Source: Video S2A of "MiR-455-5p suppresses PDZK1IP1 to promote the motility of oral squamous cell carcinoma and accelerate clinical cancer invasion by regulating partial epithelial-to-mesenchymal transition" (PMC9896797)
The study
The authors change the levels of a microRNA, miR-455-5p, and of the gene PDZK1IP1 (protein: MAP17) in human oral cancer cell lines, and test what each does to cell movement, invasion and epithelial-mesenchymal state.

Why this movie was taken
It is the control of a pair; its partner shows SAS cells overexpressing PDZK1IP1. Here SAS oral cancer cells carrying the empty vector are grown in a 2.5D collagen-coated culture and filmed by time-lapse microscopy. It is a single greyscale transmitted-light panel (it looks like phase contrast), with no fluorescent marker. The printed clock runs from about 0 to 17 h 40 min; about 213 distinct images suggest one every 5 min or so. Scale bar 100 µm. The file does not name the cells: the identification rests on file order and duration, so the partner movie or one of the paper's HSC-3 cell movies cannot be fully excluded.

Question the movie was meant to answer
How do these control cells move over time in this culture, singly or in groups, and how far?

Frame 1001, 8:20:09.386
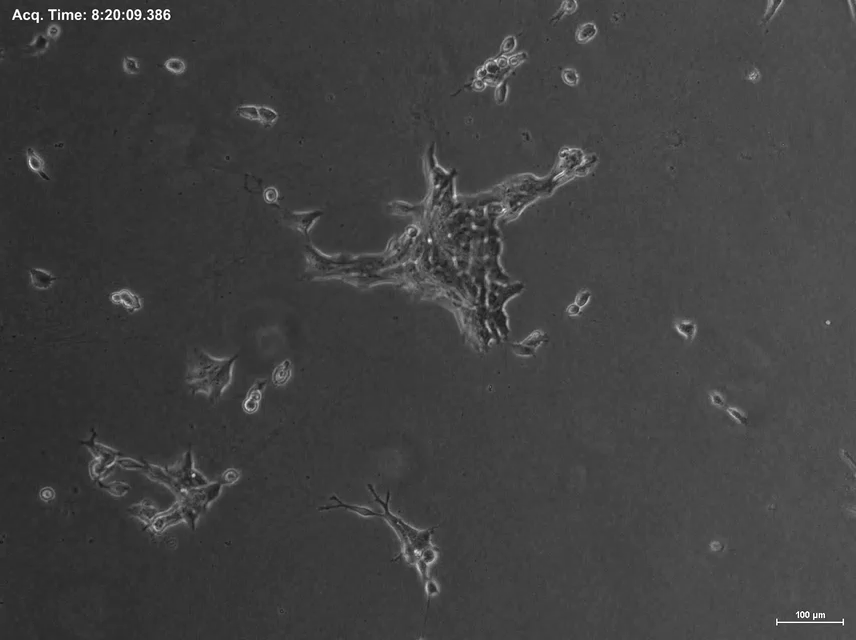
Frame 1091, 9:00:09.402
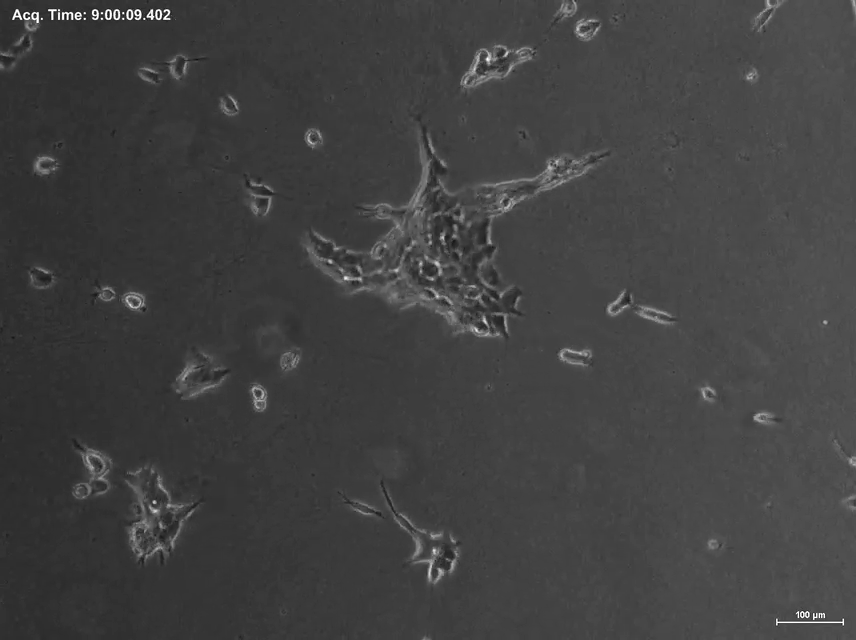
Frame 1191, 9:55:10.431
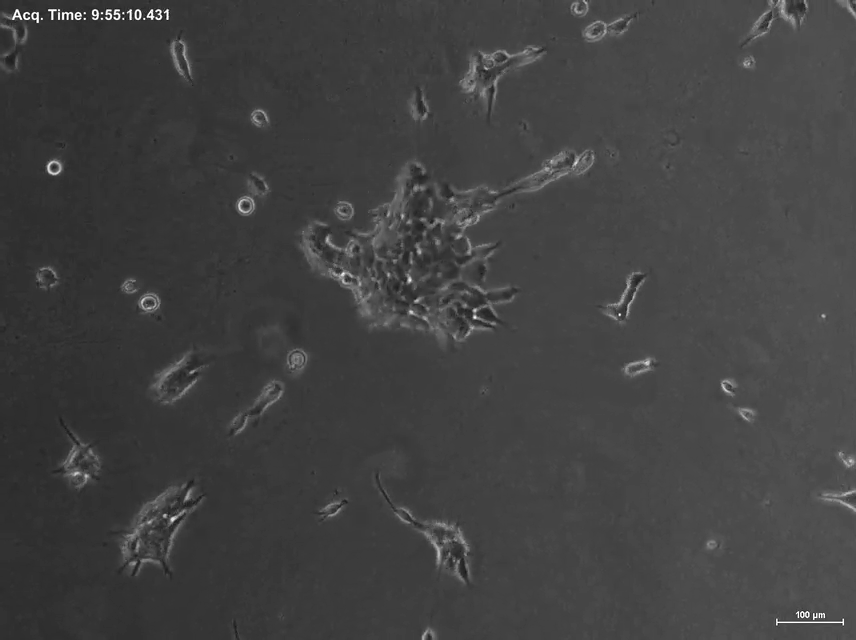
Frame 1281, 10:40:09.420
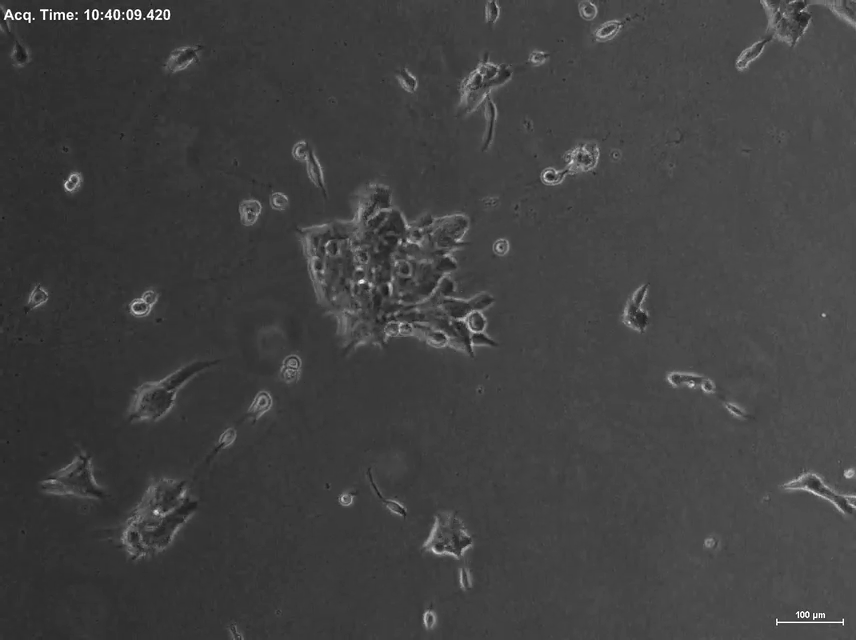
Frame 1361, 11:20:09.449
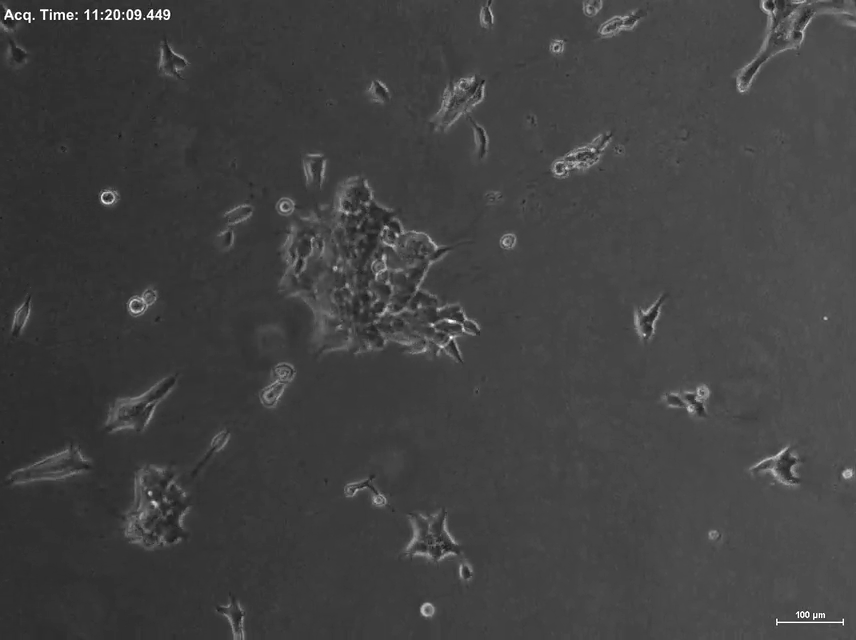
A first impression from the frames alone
A nearly stationary granular, multi-lobed body stays in place while the island moves onto and past it. Frames: a cell released at about 7:30 creeps a short way toward the island, rounds with a granular interior, looks two-lobed by 10:35, and touches the island's lower-left corner by 11:35. From 12:05 a compact, bubbly rosette sits at that contact. It is still recognisable at 13:40, 14:35, 15:35, 16:40 and 17:10. Between about 12:05 and 16:00 it shifts only some 30 µm in the field, while the island's approximate centre moves left by roughly 100 µm or more. It therefore goes from the corner to the interior without travelling with its neighbours. The notes treated this docking as ordinary recruitment through new junctions. Known: epithelial cells can engulf dying neighbours, and some carcinoma cells form cell-in-cell structures. Inference: this may be a dying, engulfed or matrix-anchored cell that the sheet overran. It could also be several small cells or debris lying above or below the sheet. Identity across the sampled intervals is inferred.

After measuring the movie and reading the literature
Moving cancer-cell island slides past a rounded cell
In one control movie, one rounded, grainy cell met by a moving island of oral cancer cells stayed almost in place for about three hours while the tissue around it flowed past; what became of it after that cannot be told.

What cannot be tested comes first. This is one body in one of four movies, unlabelled and without depth. Whether it was dying, anchored, engulfed, above or below the sheet is untested.

The cell leaves the arm of a small group at about 7:15, creeps, rounds, is two-lobed for about half an hour near 10:30, and is reached by the island between 11:35 and 12:00. At 5 min spacing it can be followed by eye as one object through docking.

For the next three hours the island flows past it. Between 12:30 and 15:20 its net shift, by eye, is about 20 um while nearby tissue flows about 97 um. None of 51 tracers around it over the whole window, and none of 66 in its second part, moved 20 px (29 um) or less. Since by-eye positions could mislead, I followed fine texture automatically. Two of three settings gave about 28 um; 0 of 27 and 1 of 27 other island points moved as little. The third setting lost the body, and the successful runs wandered before returning, so only the net shift is supported. During the first 70 min the body moved at about half the flow, so it was not fixed from the start.

The claim that it stays in place to the end does not hold. At 15:05-15:20 the rosette turns disordered, and at 15:25 a crisp ring stands about 15 um away where a dark island cell has arrived. Back-tracking the ring leads to that cell. The ring then moves at 0.66 of the tissue flow. Capture by the passing cell, a different structure, and simple dragging all remain open.

The best reading of the first phase is a rounded cell weakly coupled to the island. Engulfment from the start is unlikely, since an engulfed cell should move with its host. Another rounded cell, at the corner, was incorporated and carried, so being left behind is not a rule.

No equivalent was found in the 3 other movies, but the only other SAS island barely moves. The paper uses this movie to show collective migration; Fig. 5B outlines the island and does not mark the body, and no supplementary legend describes it. Mitosis-linked entosis, cell-in-cell events in oral cancer and epithelial clearance of corpses are known. What remains new is one measured slip event, of modest interest.

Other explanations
The late-phase figures (rivals 1, 2 and simple dragging) divide the outcomes after 15:25; rivals 3 and 4 can overlap with these.

1. Different objects before and after 15:25. For: ring back-tracks to the arriving dark cell; 10 px jump in one interval. Against: fine-texture energy stays roughly continuous there, and the ring still lags its surroundings. About 0.4.

2. Engulfment or cell-in-cell. For: ring in a dark surround from u185; known in oral carcinoma. Against: a cell already inside a host should move with it, which it did not before 15:20; a fully carried cell should move at 1.0 of flow, and this one moves at 0.66; concentric rings also come from defocus (general knowledge). About 0.25 late, below 0.1 before 15:20.

3. Division at u123-124. For: one round outline becomes two lobes with a septum in 5 min; area rises about 20-25%. Against: a small granular lobe is already present at u114-116, lobes look unequal, and they become one outline by u132. A lump carried with the flow later back-tracks to the foot of the attached string cell, so it is not evidence for a separated daughter. About 0.2.

4. Living cell held by the matrix. For: long residence. Against: it crept when alone and moved at 0.56 of flow at first. About 0.15, overlapping with the main reading.

5. Stage or optical artefact. Excluded by drift and ghost position.

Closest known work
Nearest: PMC5505699 (opened, passages), mitosis-driven entosis in adherent epithelial and cancer lines. Same: rounded, possibly dividing cells meet adherent epithelial cells, filmed. Differs: internalisation is shown with labels and electron microscopy; no moving island passing a stationary cell in the passages read.

PMC9280122 (opened, passages): review of cell-in-cell events in oral carcinoma. Same tumour type; mainly histology, no such movement in the passages read.

PMC13522565 (opened, passages): zebrafish epithelium clears apoptotic cells at its basal surface without losing cohesion. Differs: embryo, labelled, not a migrating tumour island.

PMC9203807 (abstract only): tumour cells entering a monolayer, the reverse case.

Left as new: only the measured slip of a moving carcinoma island past one rounded cell, n=1. No direct match in three searches, which is weak evidence of novelty.

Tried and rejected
Template tracking of the rosette: leaves it for passing tissue. Texture-centroid tracking, radius 9 over u150-184: ran off to 92 px; radii 12 and 15 and all u164-184 runs held in net shift. Fixed optical ghost: over 20 px away. Fragment split off and carried: back-tracks to the string cell's foot, not claimed. Area rise as proof of two cells: too small and unlabelled. Contrast case, n=1: the rounded cell at the lower-left corner, (233,397) at u165, joined the sheet edge by about u183 and tracks to (203,407) at u193, so rounded cells are not always left behind.

